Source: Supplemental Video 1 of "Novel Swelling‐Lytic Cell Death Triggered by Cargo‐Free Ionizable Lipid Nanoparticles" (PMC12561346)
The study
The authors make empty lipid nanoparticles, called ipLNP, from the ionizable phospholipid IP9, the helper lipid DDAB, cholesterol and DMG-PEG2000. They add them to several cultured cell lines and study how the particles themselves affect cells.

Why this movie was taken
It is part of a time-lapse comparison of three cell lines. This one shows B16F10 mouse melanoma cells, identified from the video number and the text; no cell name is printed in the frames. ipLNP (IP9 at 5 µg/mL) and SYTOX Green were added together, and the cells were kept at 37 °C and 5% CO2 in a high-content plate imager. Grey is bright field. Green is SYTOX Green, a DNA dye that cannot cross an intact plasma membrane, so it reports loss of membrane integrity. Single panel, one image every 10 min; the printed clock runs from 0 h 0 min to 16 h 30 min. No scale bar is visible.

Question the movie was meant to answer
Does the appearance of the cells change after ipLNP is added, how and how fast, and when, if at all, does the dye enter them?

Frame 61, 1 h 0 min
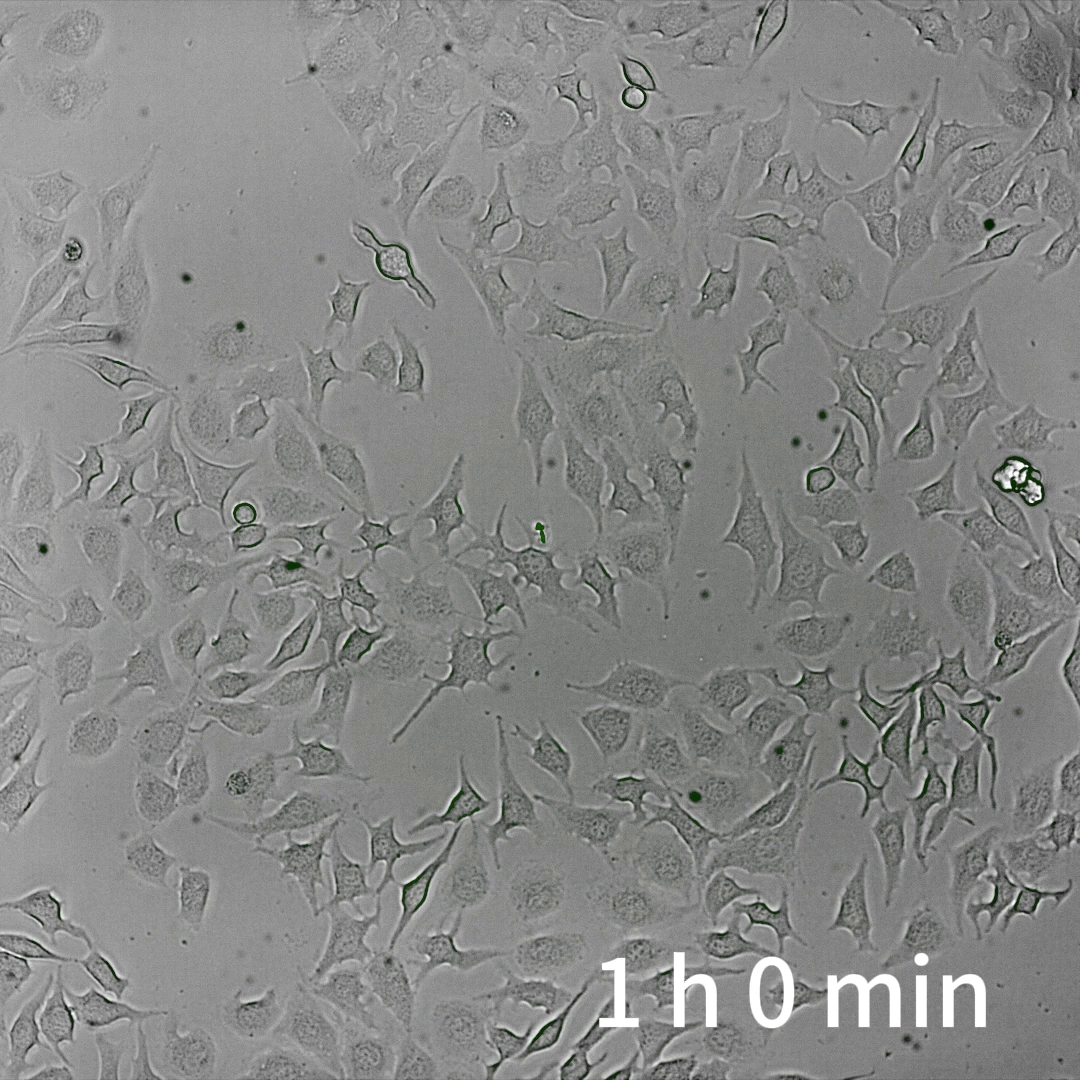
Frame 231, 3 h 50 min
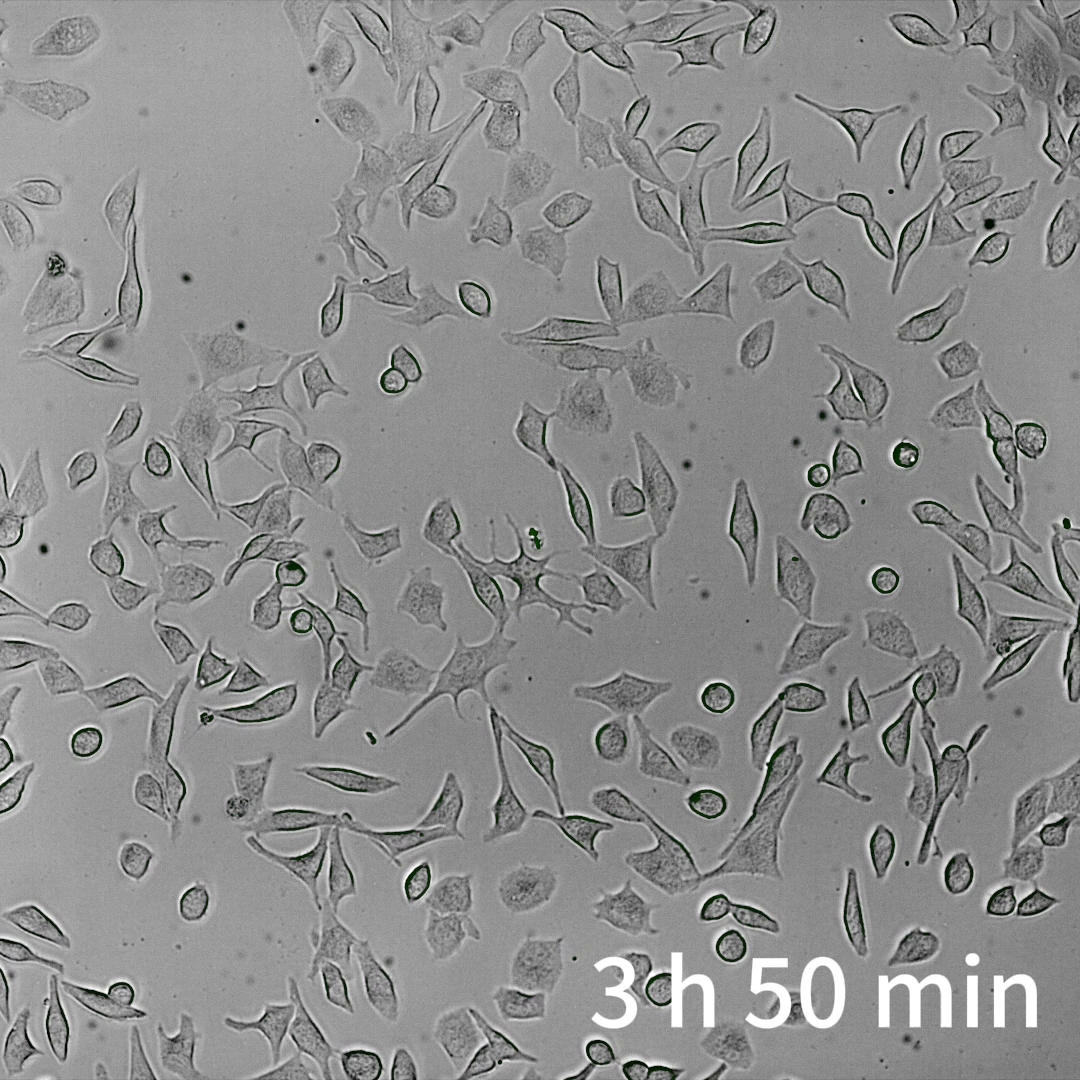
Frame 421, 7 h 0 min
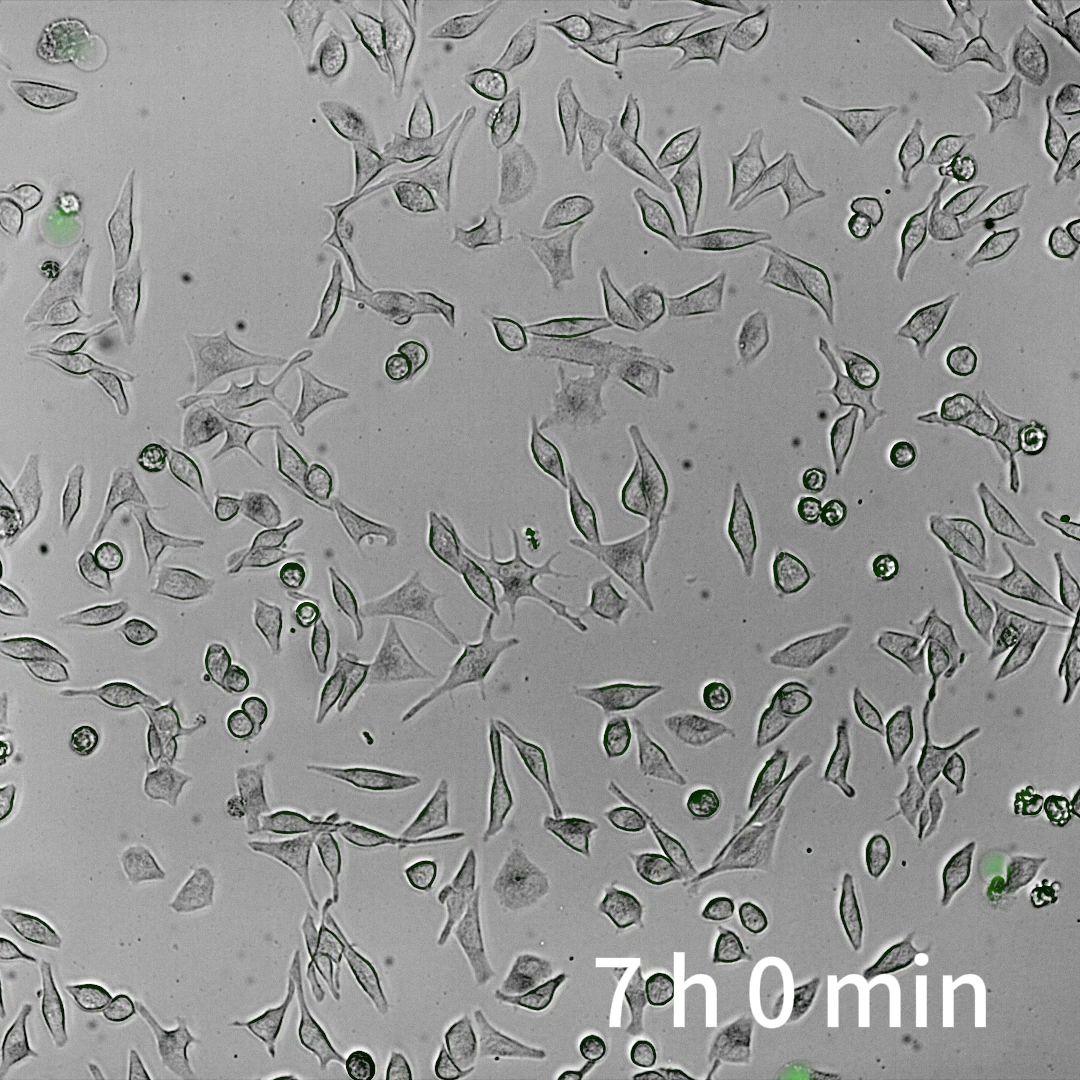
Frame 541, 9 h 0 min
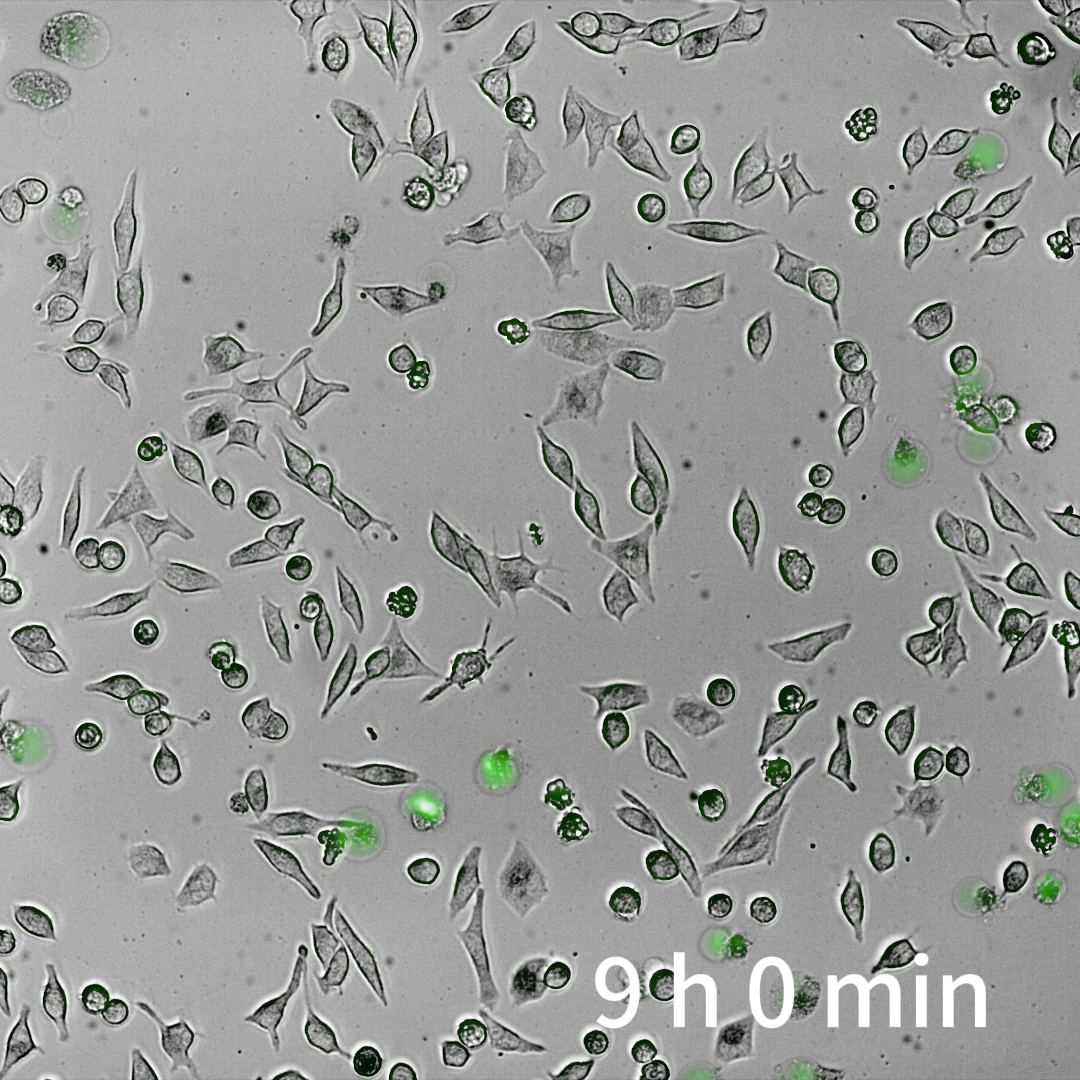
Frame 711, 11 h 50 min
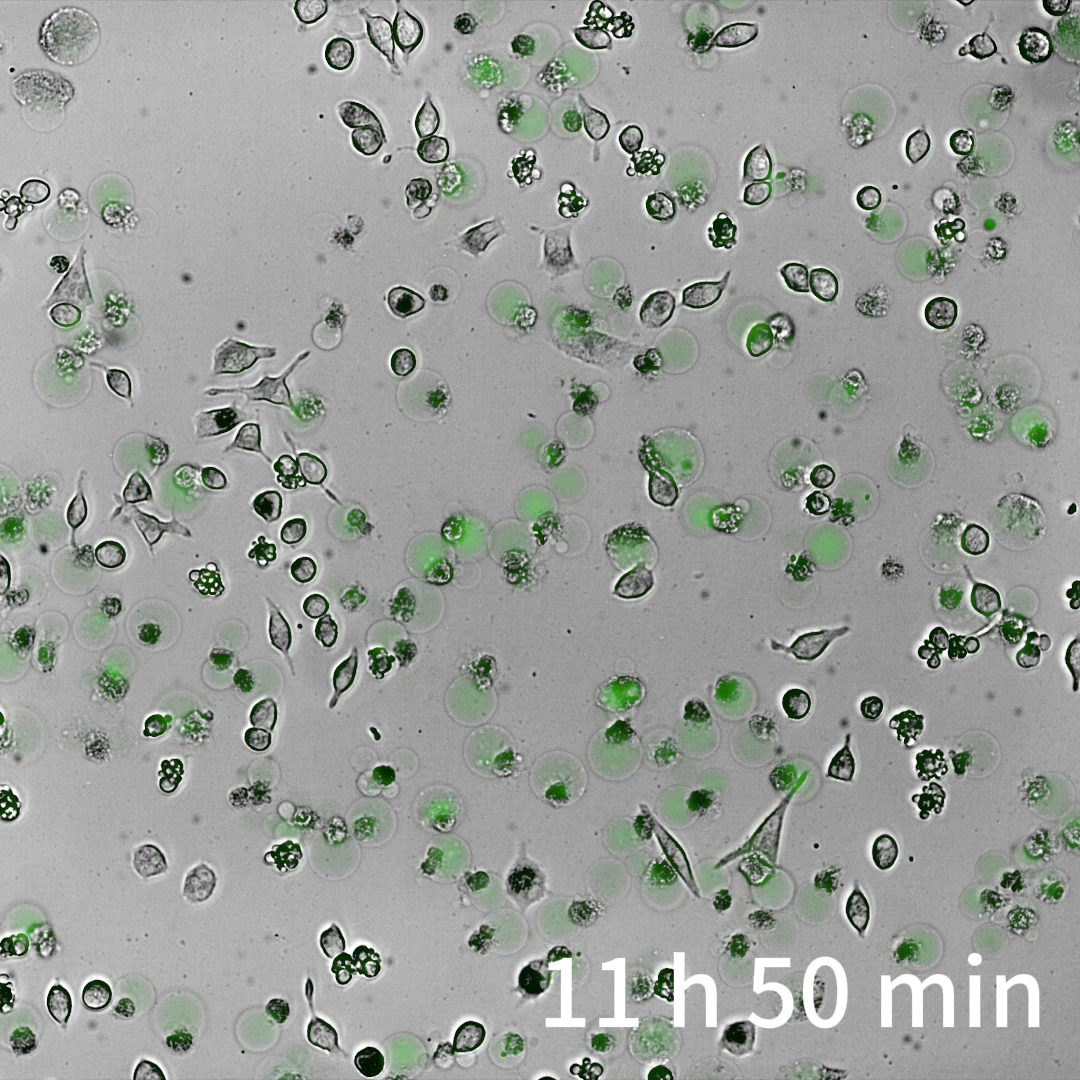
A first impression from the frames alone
One cell blisters three times and reverses the change twice before it dies. Seen: this cell is a bright blistered ball at 3 h 10 to 3 h 40, a smooth ball at 4 h 10, and an angular then spindle-shaped cell from 4 h 40 to 6 h 30. It is a blistered ball again at 7 h to 7 h 30, a smooth ball from 8 h to 9 h 50, blistered again at 10 h 20 to 10 h 50, smooth at 11 h 10, and a granular remnant by 11 h 40. It holds the same position throughout, so its identity is fairly safe. No clear dye fills it during the earlier episodes. Inference: contractile blebbing here is not a one-way execution step. Repeated membrane wounding and repair, pulses of RhoA/ROCK activity, or failed mitotic attempts could each produce this. It revises the note that this kind of cell simply stays round for hours.

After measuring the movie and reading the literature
A few melanoma cells blister, recover, then burst
In a dish of melanoma cells given empty lipid nanoparticles, 3 of 14 cells that rounded up with small blisters in the first seven hours clearly spread out again before they blistered anew, while 9 stayed round.

What is missing comes first: no untreated B16F10 movie, no chromatin, calcium or caspase marker, and no ROCK or ESCRT test. Cause and mechanism are therefore inference.

The reader's cell is real and is one cell, alone at its spot at full rate. It is a blistered ball at 3:00-3:40, smooths and becomes a spindle, blisters again at 6:50-7:40, stays a smooth ball, forms large lobes at 10:00-11:00, smooths for three images and is a granular remnant at 11:40. Two corrections: a one-image rounding at 2:10 was missed, and only the first main bout is followed by re-spreading.

How common is it? Of 25 automatic tracks from 1:40 to 7:00, I kept 14 blistered-ball cells by eye. Three clearly re-spread (A, B, C), two partly, nine stayed round. A fourth clear case, D, lies outside the counted area. So the claim holds for a minority, and the earlier note that such cells stay round holds for most. B re-spreads after both its bouts before it lyses.

Two kinds of blebbing can be told apart by eye. Small blisters on a compact ball can reverse. Large lobes end in lysis wherever the strips run on, and no cell was seen to re-spread from them, although the target's lobes did smooth briefly. That last point weakens a sharp division.

Repeated mitosis is unlikely. Four early divisions each gave two daughters one image after the ball. Their balls measure 872-1,344 px; the median is 598 for A, 546 for B and 844 for C, so size argues well for A and B but poorly for C. None of these bouts yields two cells. Membrane wounding and repair is untested: B shows no dye in its bouts and dye after lysis, but A's remnant stays dark, so its lack of dye proves little. Pulses of cortical contraction are the simplest inference; spontaneous rounding is the strongest rival.

In DC2.4 no case appears among 15 candidates viewed; in 4T1 re-spreading balls are confused with divisions.

The paper draws a forward-only sequence in Figure 4 and its text; Figure 1, the Discussion and the supplement add nothing on recovery. Figure 4c labels two blebbing phases in one 4T1 cell without comment. Reversible blebbing is well known, after wash-out of a death stimulus or with a receptor agonist. Repeated bouts under a continuing lethal lipid nanoparticle did not turn up in eight searches. This is a modest new case of a known kind.

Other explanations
1. Different cells in the spot: rejected for A by full-rate tracking, about 2%; somewhat open for C late.
2. Mitotic attempts: about 8%. All 4 early divisions followed gave two daughters one image after the ball; their balls measure 872-1,344 px. Median ball area with the same mask: A 598, B 546, C 844; C is close to the smallest division. With a stricter mask: A 441-618, B 514-585, C 710-827, one division 1,263-1,331. No bout of A-C ends in two cells. Slippage without chromatin marker is not excluded, mainly for C.
3. Membrane wounding and repair: about 15%, untested. No dye rise in bouts, but the display is dim and A stays dark even as a remnant, so small holes would be missed.
4. Spontaneous rounding, weak adhesion, light or handling stress: about 30%, needs the missing untreated control.
5. Reversed apoptosis (anastasis): about 8%; caspase-3 activity is shown in CT26, not here, and in B16F10 the paper reports rescue by vitamin E but not by the other inhibitors.
6. Focus change: rejected; neighbours in the same images are unchanged while the cell outline itself changes. 
Rivals 3-5 overlap with the contraction reading, so figures need not sum to 1.

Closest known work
Nearest, PMC6170572 (opened, passages): anastasis review; ethanol-treated cells bleb and shrink, then recover after wash-out. Same: blebbing and shrinkage can reverse. Differs: stimulus removed; repeated bouts followed by lysis not described in the passages read.
PMC3179504 (opened, passages): substance P gives ROCK-dependent blebs that vanish in minutes in U373MG and last hours in HEK293-NK1R. Same: transient contractile blebbing. Differs: receptor agonist, no lethal particle.
PMC8167089 (opened, passages): ferroptosis with calcium rise, rounding, a swelling bleb and rupture; ESCRT-III slows death. Differs: no re-spreading in the passages read.
PMC11799124 (not opened, search opening only): anastasis in melanoma cells.
PMC12561346 (source, opened): one-way sequence.
Left as new: repeated rounding-blistering with re-spreading in a few cells during continued exposure to a lethal cargo-free nanoparticle, before a separate terminal stage.

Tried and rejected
Reversal counting from contrast alone returned duplicates, lysed cells, a black speck and divisions; replaced by shape-based tracks checked by eye. That count depends on my visual sorting and misses the bottom rim (D). Cells #60 and #38 of a check are both B. Green averaged over whole windows is contaminated by dark outlines rendered green, so only bright pixels were used. The contrast search in the other movies finds lysis and re-spreading 4T1 balls, so it is not blind, but gives no clear cycle.

